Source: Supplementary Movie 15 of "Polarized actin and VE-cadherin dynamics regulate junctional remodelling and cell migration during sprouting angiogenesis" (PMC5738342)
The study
The authors film cultured human umbilical vein endothelial cells (HUVEC) to study how the actin cytoskeleton, the adhesion protein VE-cadherin and Rac signalling act at cell-cell junctions. They are interested in junction-associated intermittent lamellipodia (JAIL): transient, actin-driven protrusions at junctions.

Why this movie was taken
It belongs to the tests of Rac signalling. SEW2871 (10 µM), a sphingosine-1-phosphate receptor activator, is used to stimulate Rac. The confluent HUVEC express EGFP-p20 (green), a tagged subunit of the ARP2/3 complex, which builds branched actin networks; green shows where the tagged protein is. After a title card there are two panels: left, control before treatment; right, SEW2871 stimulation. Each has its own clock (hh:mm); in the last frame they read 01:03 (left) and 02:15 (right). Whether the right clock continues from the left, and the frame interval, are not stated. Live fluorescence was recorded by spinning-disc confocal microscopy. Scale bars 20 µm.

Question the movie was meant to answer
Does SEW2871 change the distribution or dynamics of EGFP-p20 in these cells, and if so how and where?

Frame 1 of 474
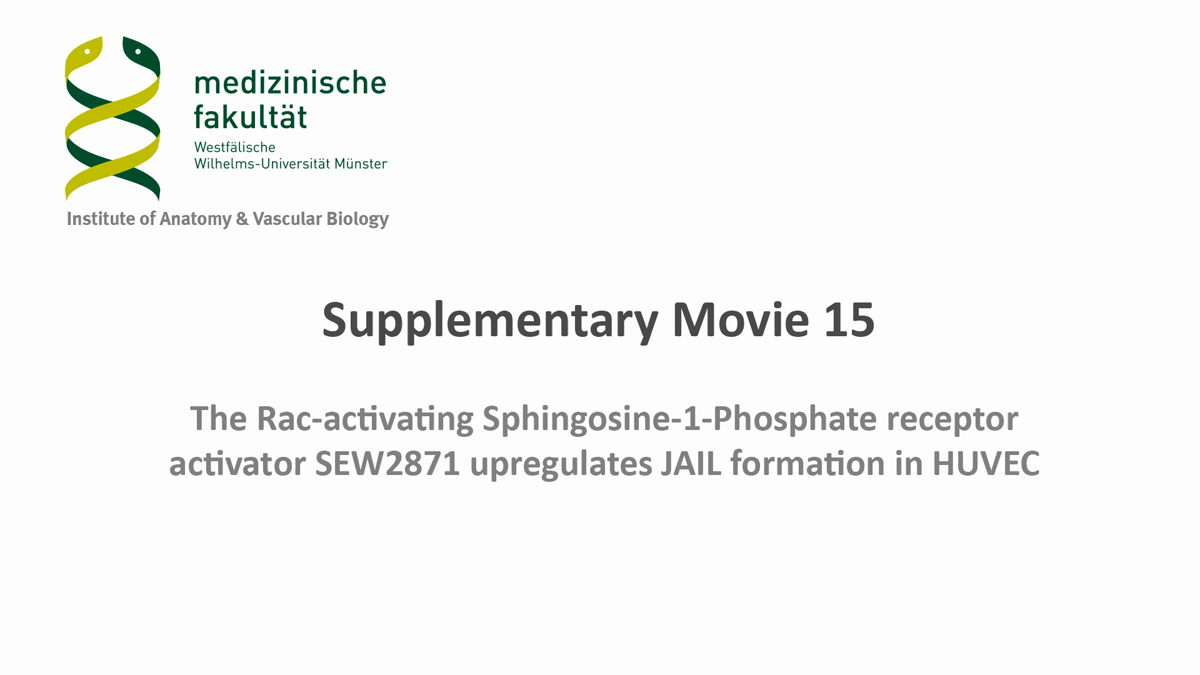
Confluent HUVEC form a monolayer in which each cell is held to its neighbours by VE-cadherin, whose cytoplasmic tail links through catenins to actin. These junctions are continually remodelled. From other work, where VE-cadherin becomes locally sparse, ARP2/3 nucleates branched actin and one cell pushes a small lamellipodium, a JAIL, over or under its neighbour. New VE-cadherin contacts form in the overlap, and the protrusion dissolves within minutes, so the junction is renewed while the sheet stays closed.

Rac is the likely switch upstream: active Rac engages the WAVE complex, which turns on ARP2/3. SEW2871 is known as a selective S1P1 agonist, and S1P1 signals through Gi to activate Rac. If that route limits JAIL formation, stimulated cells should recruit EGFP-p20 to their junctions more often, or in broader or longer-lived patches. A rise along free edges or throughout the cytoplasm would mean something different. EGFP-p20 reports where the ARP2/3 subunit gathers, and does not measure Rac activity directly.

No cells are visible yet, so their resting state is unknown. The title card states that SEW2871 upregulates JAIL formation; that is the authors' conclusion, still to be checked against the control and stimulated panels.

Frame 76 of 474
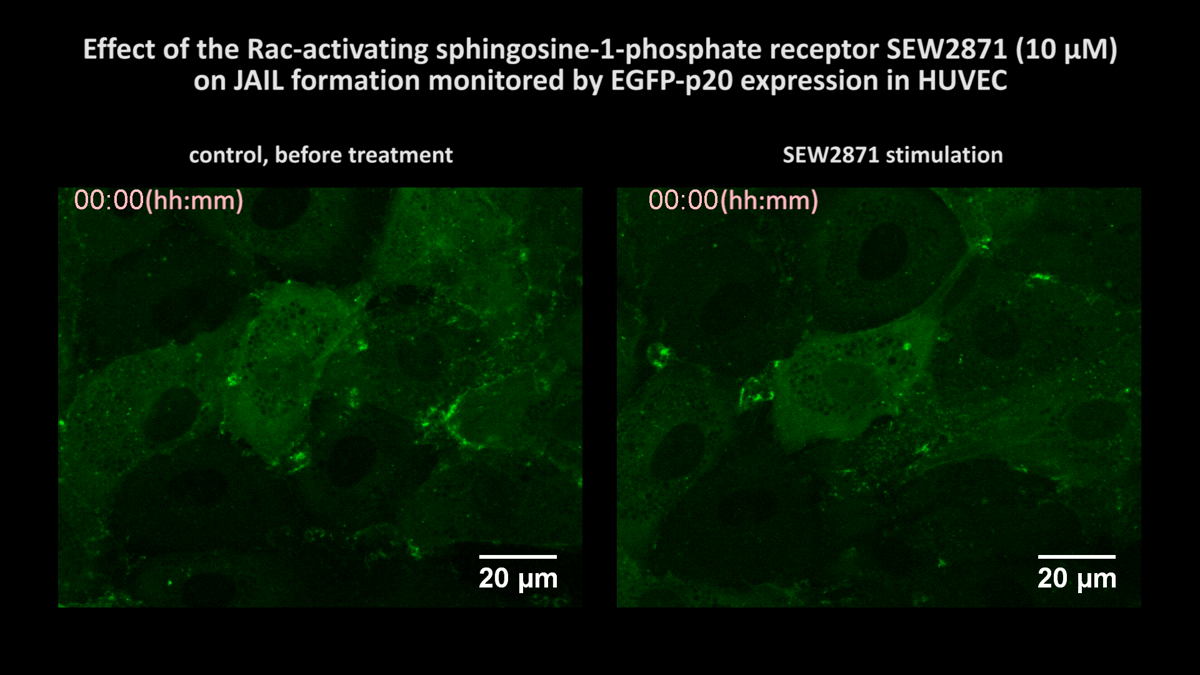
Resting endothelial cells already concentrate ARP2/3 at scattered sites. In the control, most EGFP-p20 is dispersed through the cytoplasm and weak in the nuclei, while small bright patches sit mainly along cell margins, including a branched cluster about 10 µm across where neighbours appear to meet. Local, discontinuous recruitment is what intermittent JAILs would give, although a still image cannot show that a patch protrudes or dissolves.

The stimulated panel probably shows the same field later: a brightly expressing, vacuole-rich cell lies at the centre of both, with similar neighbours around it. If so, each cell serves as its own control, which matters because expression differs between cells. The central cell's outline and its patches differ, so the sheet has remodelled between recordings.

At 00:00 on both clocks, the stimulated cells show comparably sparse, marginal patches, with no clear increase. Any SEW2871 effect must be judged from patch size, frequency and turnover over time.

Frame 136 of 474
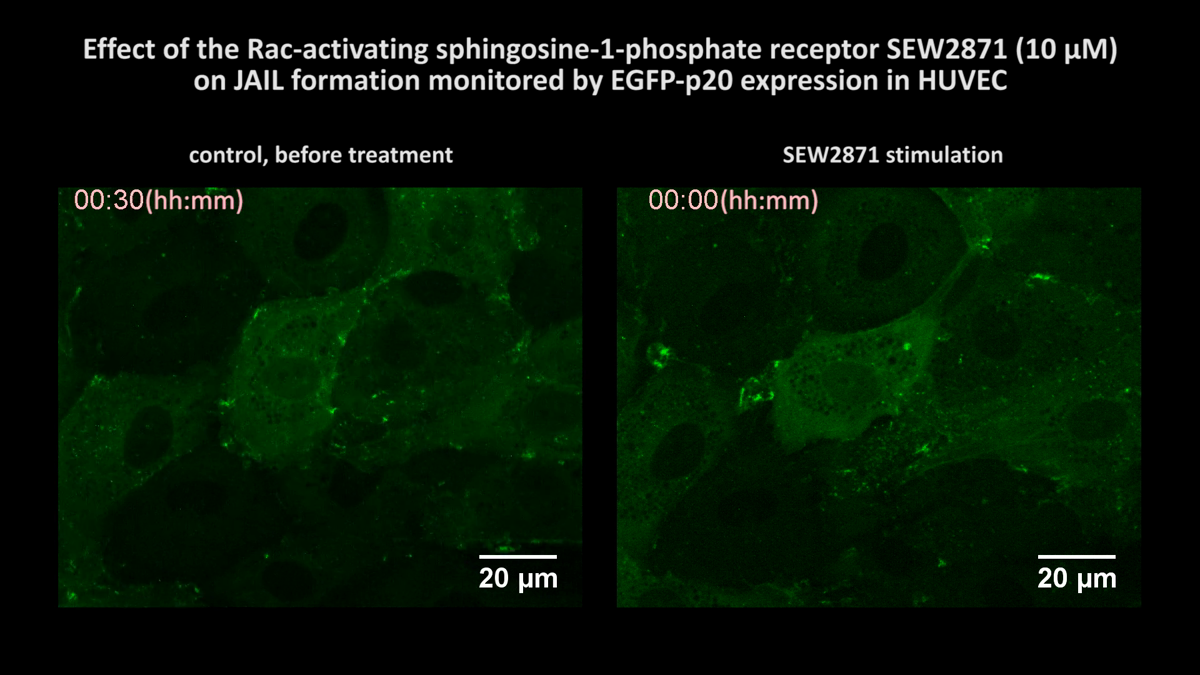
Unstimulated endothelial cells keep moving ARP2/3 from one stretch of margin to another, so this baseline is already active. Over 30 min of control recording, the branched EGFP-p20 cluster, which lies on the right neighbour's far border, one cell away from the central cell, spreads by 00:05, shrinks to a small patch by 00:10, broadens again around 00:15–00:22 as a band reaching back toward the central cell, and leaves scattered spots by 00:30. Another patch builds on the central cell's left edge at 00:20–00:25 and is gone by 00:28, when its right margin lights up instead, while the upper-right neighbour's margin is brightest at 00:05–00:12. This staggered timing favours local triggers, probably sites of weakened VE-cadherin contact, over a sheet-wide signal. It fits JAIL turnover, though neither VE-cadherin nor membrane overlap is shown.

A row of small dark openings between the central, upper and right-hand cells merges into one oval by about 00:18, so contacts here may be loose even at rest. The cells also shift, and by 00:30 their arrangement resembles the start of the stimulated panel more closely, strengthening the same-field reading. That panel is still held at 00:00, so the drug response remains untested.

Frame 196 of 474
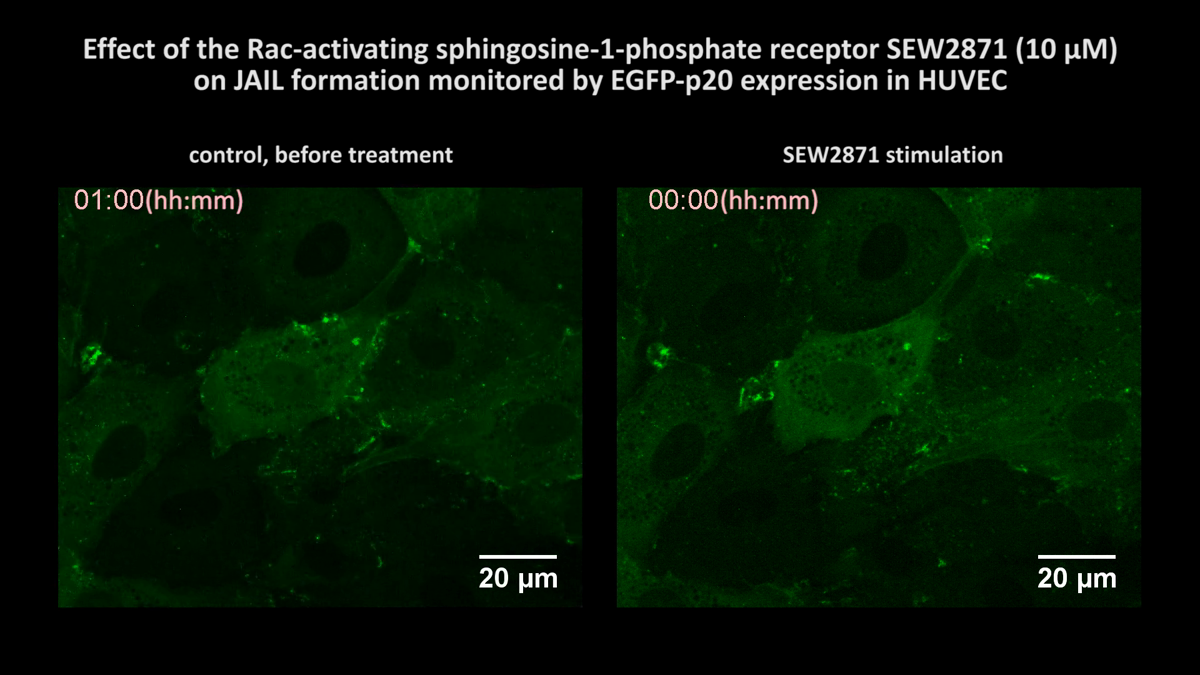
Without the drug, the endothelial cells alternate between quiet spells and bursts of ARP2/3 recruitment, and the sheet as a whole has grown quieter. Bright EGFP-p20 patches now cover about half the area they did in the first 20 min, roughly 90 against 185 µm² over the field; cell brightness falls too, so dimming explains part of this. The central cell carries patches along its left edge at 00:35–00:40 and has only small spots by 00:50. It then builds a bright, broken streak about 20 µm long on its upper-right margin at 00:54–00:55, which by 01:00 has given way to patches along its upper and right margins. Such switching within about 5 min fits JAIL turnover, probably renewing contacts strained as cells move: over this half hour the central cell changes shape, a narrow strip draws out between its upper and right neighbours toward a bright multicellular corner, and the dark oval beside the strip narrows.

That corner and a ring-like cluster at the left neighbour's margin also appear in the stimulated panel's still-held 00:00 image. The recordings are therefore almost certainly the same field, probably minutes apart, and those clusters predate any visible drug response.

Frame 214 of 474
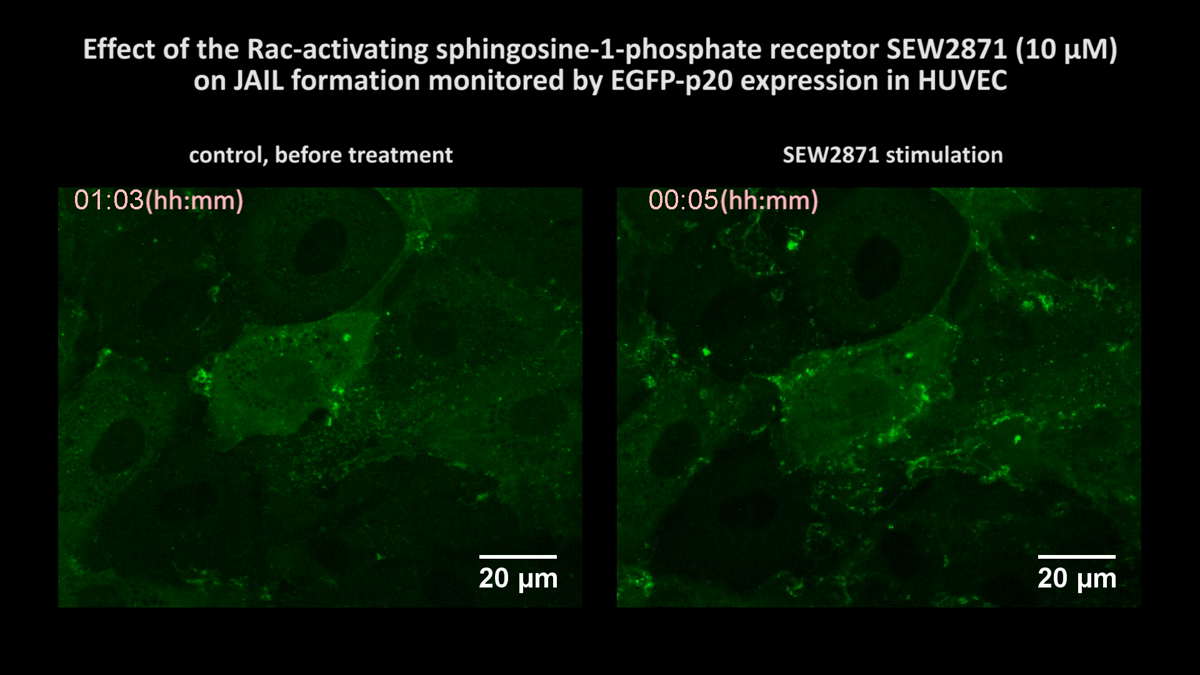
SEW2871 appears to turn scattered, locally timed ARP2/3 recruitment into a nearly synchronous response across the sheet. At 00:00 the stimulated cells resemble the control's last image at 01:03, but by 00:02 EGFP-p20 lines most of the central cell's margin and neighbours gain broad patches and curved bands. Bright patches grow from about 115 to 570 µm² over the field in two minutes; no minute of the control exceeds about 250 µm². The central cell's edge advances about 5–9 µm toward its lower and right neighbours by 00:05, as expected if new branched actin pushes lamellipodia outward, while its upper and left borders recede, the left one already doing so in the control. The speed fits recruitment of existing ARP2/3, probably through S1P1, Gi, Rac and WAVE. In other HUVEC, S1P itself raised Rac1-GTP within 30 s and gave coordinated protrusions along cell edges within 2 min (PMC4320108).

By 00:03–00:05 the near-continuous rim breaks into segments and spots and the patch area falls to about 340 µm², so the surge is partly subsiding. Receptor desensitisation or Rac inactivation could explain this. Some bands lie where dim cell borders are unclear, so not all are certainly JAILs, and without a vehicle control an effect of adding fluid remains possible.

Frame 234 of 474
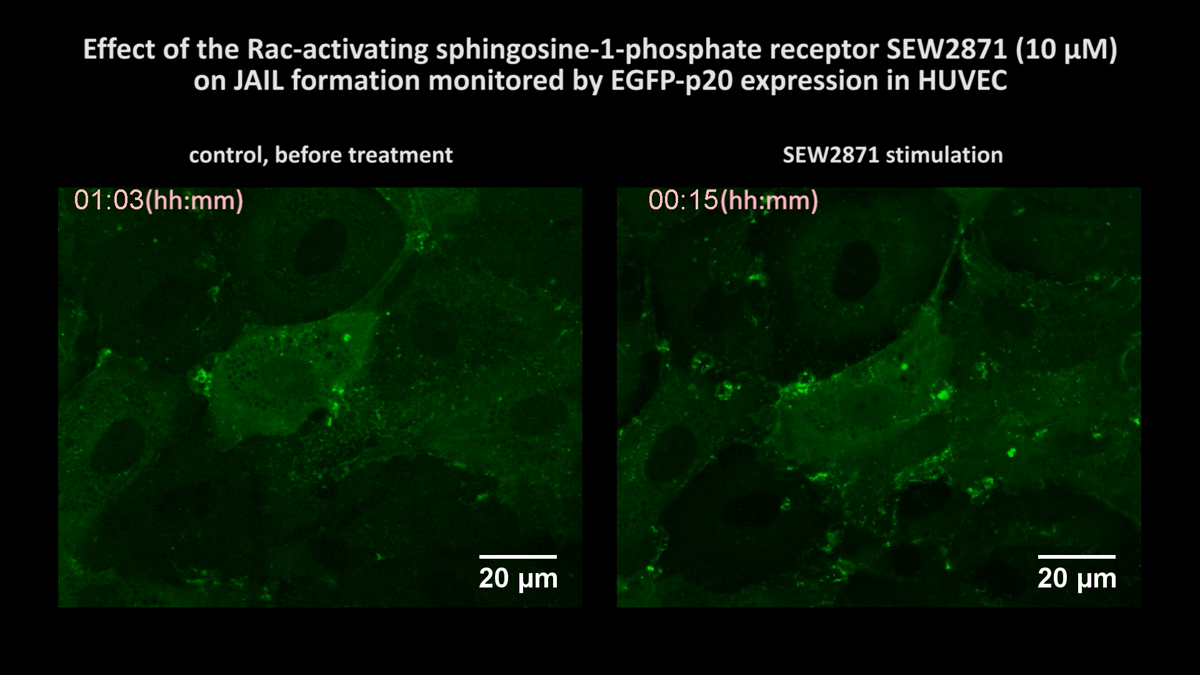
SEW2871's near-synchronous surge gives way to shifting local recruitment, so the stimulated cells regain spatially selective turnover while probably still forming more ARP2/3 sites than at the control's end. In the central cell, EGFP-p20 is strong on the right margin at 00:05–00:06, builds a band along the left edge and patches at the upper-right tip by 00:11, then breaks up. By 00:15 it gathers mainly at the upper-left corner and a compact right-hand spot. The long bands along the lower-right neighbours thin, while lacy recruitment below the central cell continues to rearrange.

This rotation suggests that stimulation still permits junctions to start and stop protrusion individually, perhaps because Rac signalling is adapting or local VE-cadherin gaps again decide where actin branches. Several patches become rings about 3–5 µm across; these may be small JAILs with ARP2/3 at their rims, but macropinocytic ruffles could look similar. The central cell also tapers toward the upper strip, so contacts are being remodelled as its shape changes.

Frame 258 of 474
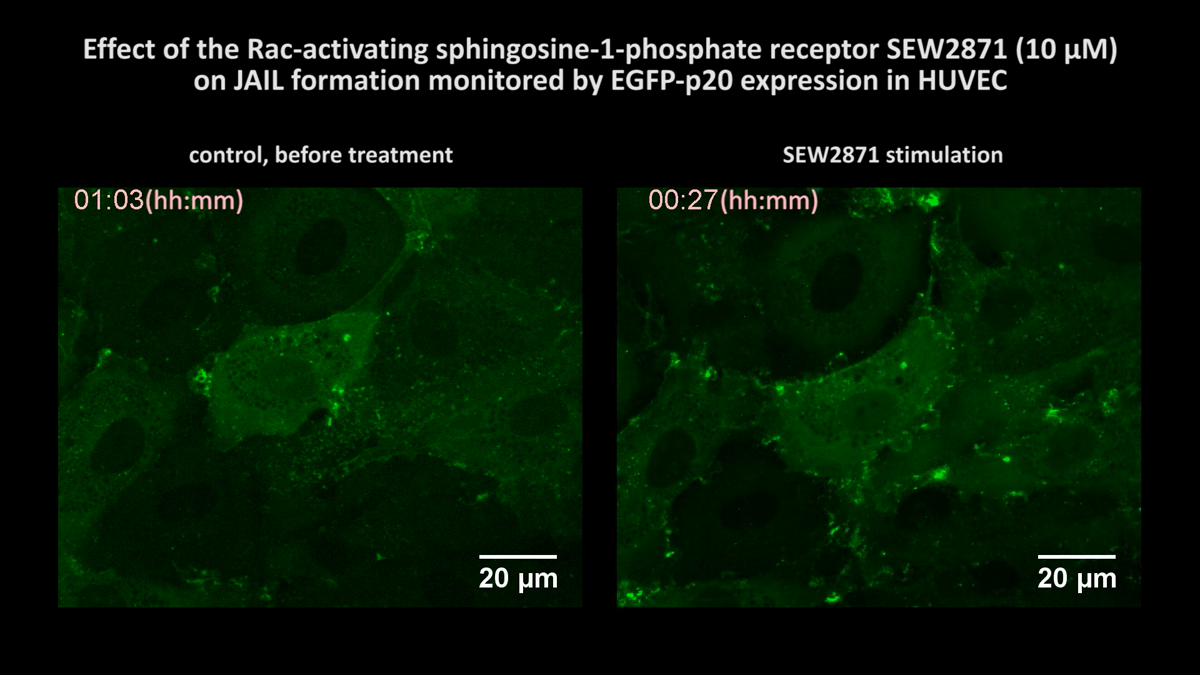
Nearly half an hour into SEW2871, the endothelial cells sustain repeated, local ARP2/3 recruitment, with no return of the initial sheet-wide surge. The central cell reuses its right margin: EGFP-p20 forms a broken band at 00:17, an arc farther up at 00:19, a short streak at 00:21 and a bright patch at 00:25, leaving mostly small spots by 00:27. Its upper-left cluster fades after 00:19, and a ring about 5 µm across appears briefly against the upper neighbour at 00:21. Patches lasting only minutes fit JAIL cycles, perhaps because Rac stays permissive while local contact gaps choose the site.

Not every bright spot is a JAIL: a compact one in the right neighbour barely moves throughout and is more likely a vesicle or aggregate.

The central cell's upper end blunts as the strip above it thins into spots, probably as an extension retracts. From about 00:21 recruitment builds at the strip's far end, where a cell entering from beyond the upper neighbour (the corner cell) presses against it. Patches still seem more numerous than at the control's end, but amplification has clearly become uneven.

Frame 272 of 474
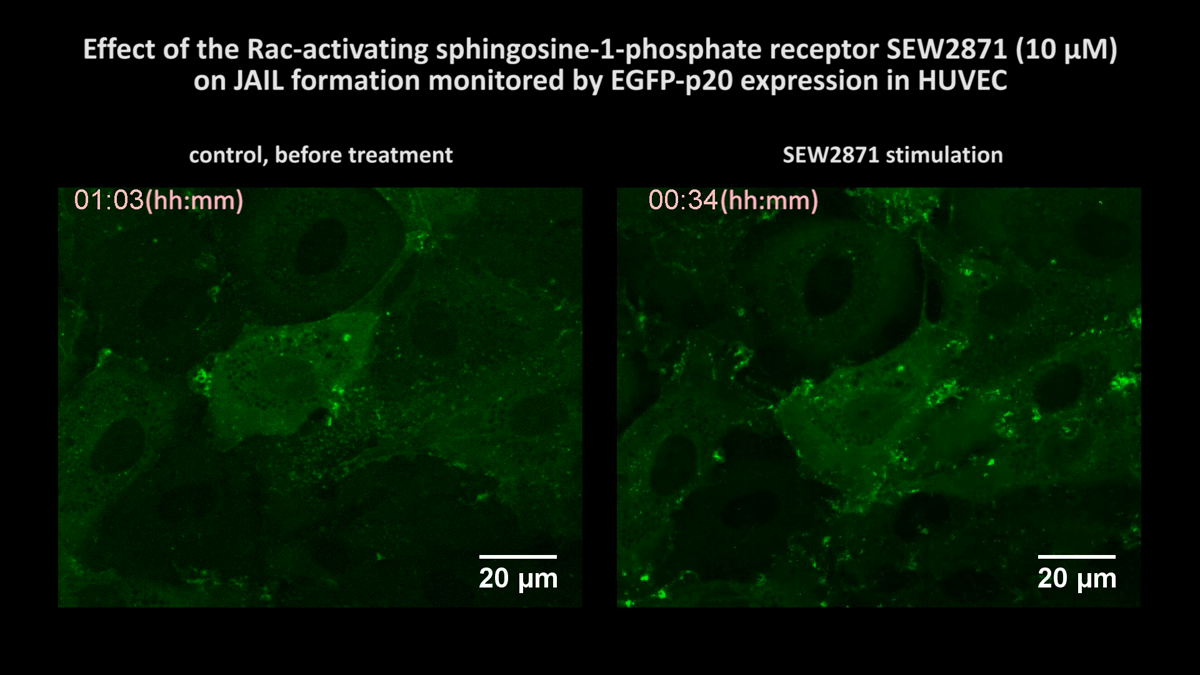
Half an hour into SEW2871, the endothelial cells still start new ARP2/3 bursts at separate sites. In the central cell, EGFP-p20 marks the lower-right margin at 00:28, shifts to the lower tip at 00:29, builds along the upper-left border by 00:31, then returns to the lower right at 00:33. By 00:34 ring-like clusters also line its right margin. Right-hand neighbours fire on their own schedule, with a broad patch at 00:29 and separate bands at 00:31 and 00:33. This fits permissive Rac with local triggers, though rings could still be macropinocytic ruffles.

Not all recruitment is brief: the corner cell's tip, beside the upper neighbour, keeps a lacy, changing patch throughout, perhaps successive overlapping protrusions.

The strip above the central cell is now a single thin tether, and the dark oval beside it widens from about 00:30, so this contact is probably being stretched. The oval may be a small intercellular gap, but dim, thin cytoplasm would look the same without a membrane or VE-cadherin marker.

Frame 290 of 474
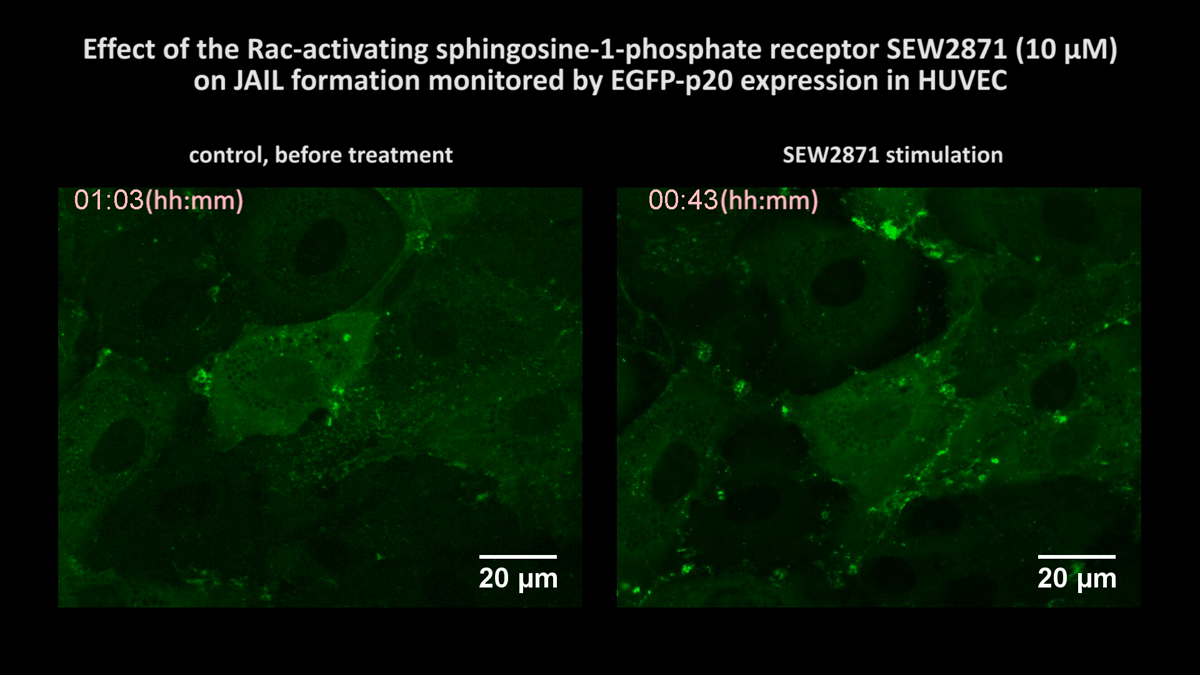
SEW2871-treated endothelial cells keep cycling ARP2/3 between junctional sites, yet the contact beside the upper neighbour comes apart. The tether fades from 00:35 and only a faint trace remains by 00:40. The dark oval then merges with a dark crescent along the upper neighbour's right flank, and together they grow from about 60 µm² at 00:33 to 130 µm² by 00:42. The upper neighbour's denser cytoplasm is probably withdrawing, leaving either a gap or a lamella too thin to show. EGFP-p20 flares inside the crescent at 00:39 and 00:41–00:42, which favours thin protrusions already reaching into it, although no membrane marker shows whose they are.

Along the central cell's lower-right border, a ring-like patch at 00:37–00:38 has mostly gone by 00:39; a separate hollow outline about 10 µm long is there at 00:40 and compact patches replace it at 00:41. Such turnover within a minute or two leaves small JAILs and ruffles equally possible. By 00:43 a broken line of recruitment about 30 µm long follows this border. The corner cell's tip weakens after 00:37, then flares at 00:42–00:43 as right-hand neighbours quieten, so pulses continue without sheet-wide synchrony.

